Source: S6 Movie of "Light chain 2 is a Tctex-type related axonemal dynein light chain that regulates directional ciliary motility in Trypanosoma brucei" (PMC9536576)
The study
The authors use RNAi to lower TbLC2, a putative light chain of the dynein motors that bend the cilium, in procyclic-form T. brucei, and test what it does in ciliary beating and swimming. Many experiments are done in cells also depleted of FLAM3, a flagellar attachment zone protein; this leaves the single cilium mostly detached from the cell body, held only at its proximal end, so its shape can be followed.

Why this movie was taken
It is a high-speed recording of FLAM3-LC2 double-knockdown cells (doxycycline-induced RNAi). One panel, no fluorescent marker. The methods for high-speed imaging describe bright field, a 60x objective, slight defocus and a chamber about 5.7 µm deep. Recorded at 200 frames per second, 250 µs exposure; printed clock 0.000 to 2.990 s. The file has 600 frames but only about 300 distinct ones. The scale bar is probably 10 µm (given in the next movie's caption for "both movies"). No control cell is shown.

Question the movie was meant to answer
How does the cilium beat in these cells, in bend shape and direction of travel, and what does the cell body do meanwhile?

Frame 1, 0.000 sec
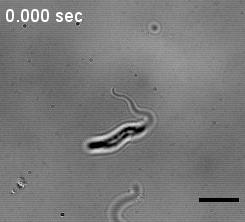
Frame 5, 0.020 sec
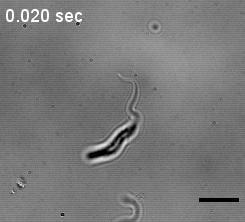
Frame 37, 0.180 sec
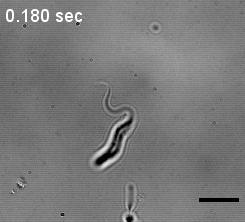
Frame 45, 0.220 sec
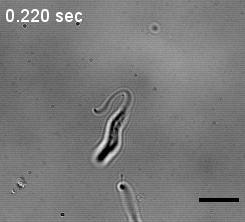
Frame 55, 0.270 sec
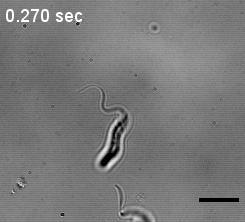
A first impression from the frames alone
The two beat modes fold to opposite sides of the cell, always the same side for each mode. Seen: facing from the rear toward the ciliated end, the cilium folds to the left side in the image during tip-to-base beating (0.000, 0.480, 1.160, 1.800, 2.135, 2.560 s). The basal fold of each reversal lies on the right side (0.780, 1.550 s, and less clearly 2.900 s). This holds while the body turns through almost one and a half rotations. The notes mention fold sense only for the first two reversals. Inference: each direction has its own static curvature of opposite sign, probably built into the axoneme or paraflagellar rod. Related kinetoplastids have a fixed bend polarity for base-to-tip beats. The opposite bias in both modes could explain why both turn the body the same way.

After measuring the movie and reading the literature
Trypanosome cilium swings sides when its beat reverses
In the two knockdown trypanosomes filmed closely enough to tell, the cilium lay mostly on one side while waves ran tip-to-base and swung to the other side at the start of every reversal scored, the side being set near its base.

What could not be settled comes first. There is no FLAM3-only movie, no marker of the cell's own left and right, and the paper's S11 figure, which plots mean shape by beat mode, could not be opened. A direct test of the reader's mechanism went against it (41).

Trypanosomes usually beat the single cilium from tip to base, and briefly reverse to base-to-tip when reorienting. The first reader saw the cilium on the cell's left in the usual mode and on its right at each reversal. With every frame turned so that the ciliated end pointed up, this holds in the filmed cell (11). During tip-to-base beating all 28 beat-length windows average left (39), through about 1.5 body turns (10), and phase lags confirm the wave direction at about 14 Hz (33). All three reversals open to the right, two clearly and one in a tilted cell (11, 33). 'Always' is too strong: only the first fold is on the right, and the second half of both complete reversals lies left (12).

In S8, a second cell whose body is stationary, five of five swings go right and two of two tip-to-base stretches lie left (34, 39). The swing folds travel outward in all five, so they are base-to-tip (41). Body turning therefore does not create the bias. This makes two cells in all, and the same side in both could be a coin toss.

What differs between modes? The reader proposed opposite static curvatures. In frames that could be traced, forward beating bends left only in the proximal third and is on average straight beyond it. In right swings the cilium leaves the body already pointing right, then turns left, as in forward beating (41). So the sign flip seen is at the base. Tightly folded frames could not be traced, which limits this test. Whether the basal flip is active bending of fixed polarity or a passive hinge pushed by reversed thrust is untested, as is any role of axoneme or rod. The idea that opposite biases explain same-way turning is weak: reversals net only about 12-33 degrees, with back-rotation (33).

The paper reports asymmetric forward and reverse beats and a static component that differs by mode (18, 21); Figs 6 and 7 do not show side by mode (19, 43). In Leishmania the reversal has a strongly preferred side and the forward beat is nearly straight (28, 38). What remains new is modest: in two knockdown T. brucei cells the forward beat also has a side, opposite to the opening bend of the reversal. Signed shape per mode in FLAM3-only and FLAM3-LC2 cells with a rod marker would decide it.

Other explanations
(1) Passive hinge or kink at the flagellar exit, pushed one way or the other by thrust of opposite sign: fits the basal flip in 41 and cannot be excluded; about 20%. (2) Opposite whole-cilium static curvature built into the axoneme: weakened by 41, though folded frames are missing. (3) Drag or wall effect of a turning cell: body turning is excluded by S8 (39), the wall of the shallow chamber is not; under 10%. (4) Chance agreement between two cells: a coin toss between cells, as neither has a marker for its own left and right; within-cell consistency is not affected. (5) Projection of a 3D beat: true for frames 545-600 (11). (6) Effect of LC2 loss: not testable here; the paper gives an asymmetry ratio of 1.35 in FLAM3-LC2 KD against 1.11 in FLAM3 KD (18).

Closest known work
Nearest: PMC7595685 (opened, 28, 38), Leishmania: the base-to-tip beat has a strongly preferred polarity relative to the paraflagellar rod, kept without the large rod or lateral attachment; tip-to-base beating is very near straight; paralysed Hydin and IC140 mutants curl the opposite way. Same: fixed side of the reversal. Left as new: T. brucei knockdown cells, and a side bias in the forward mode opposite to the opening bend of the reversal. PMC9536576 (source, opened): static component differs by mode. PMC6737910 (opened, 37): reversed beat of T. brucei not so well characterised. PMC11971395, PMC12637542 (keyword passages opened, 32, 35): Leishmania beat mutants, nothing on side by mode in the passages returned. PMC4924999 (search abstract only, 31): symmetric and asymmetric Chlamydomonas beats.

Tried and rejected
Opposite static curvature along the whole cilium: tested by tracing and not found; the flip is basal (41). Both modes turning the body alike: forward episodes +120, +113, +222 deg; reversals +49 and +41 in the opening swing, then -16 and -29, net about +33 and +12 (33). First tracing failed in folded frames (10). First S8 mask lost the cilium and was replaced (15, 16). Second S6 cell too partial to score (17). No identical consecutive frames (1).

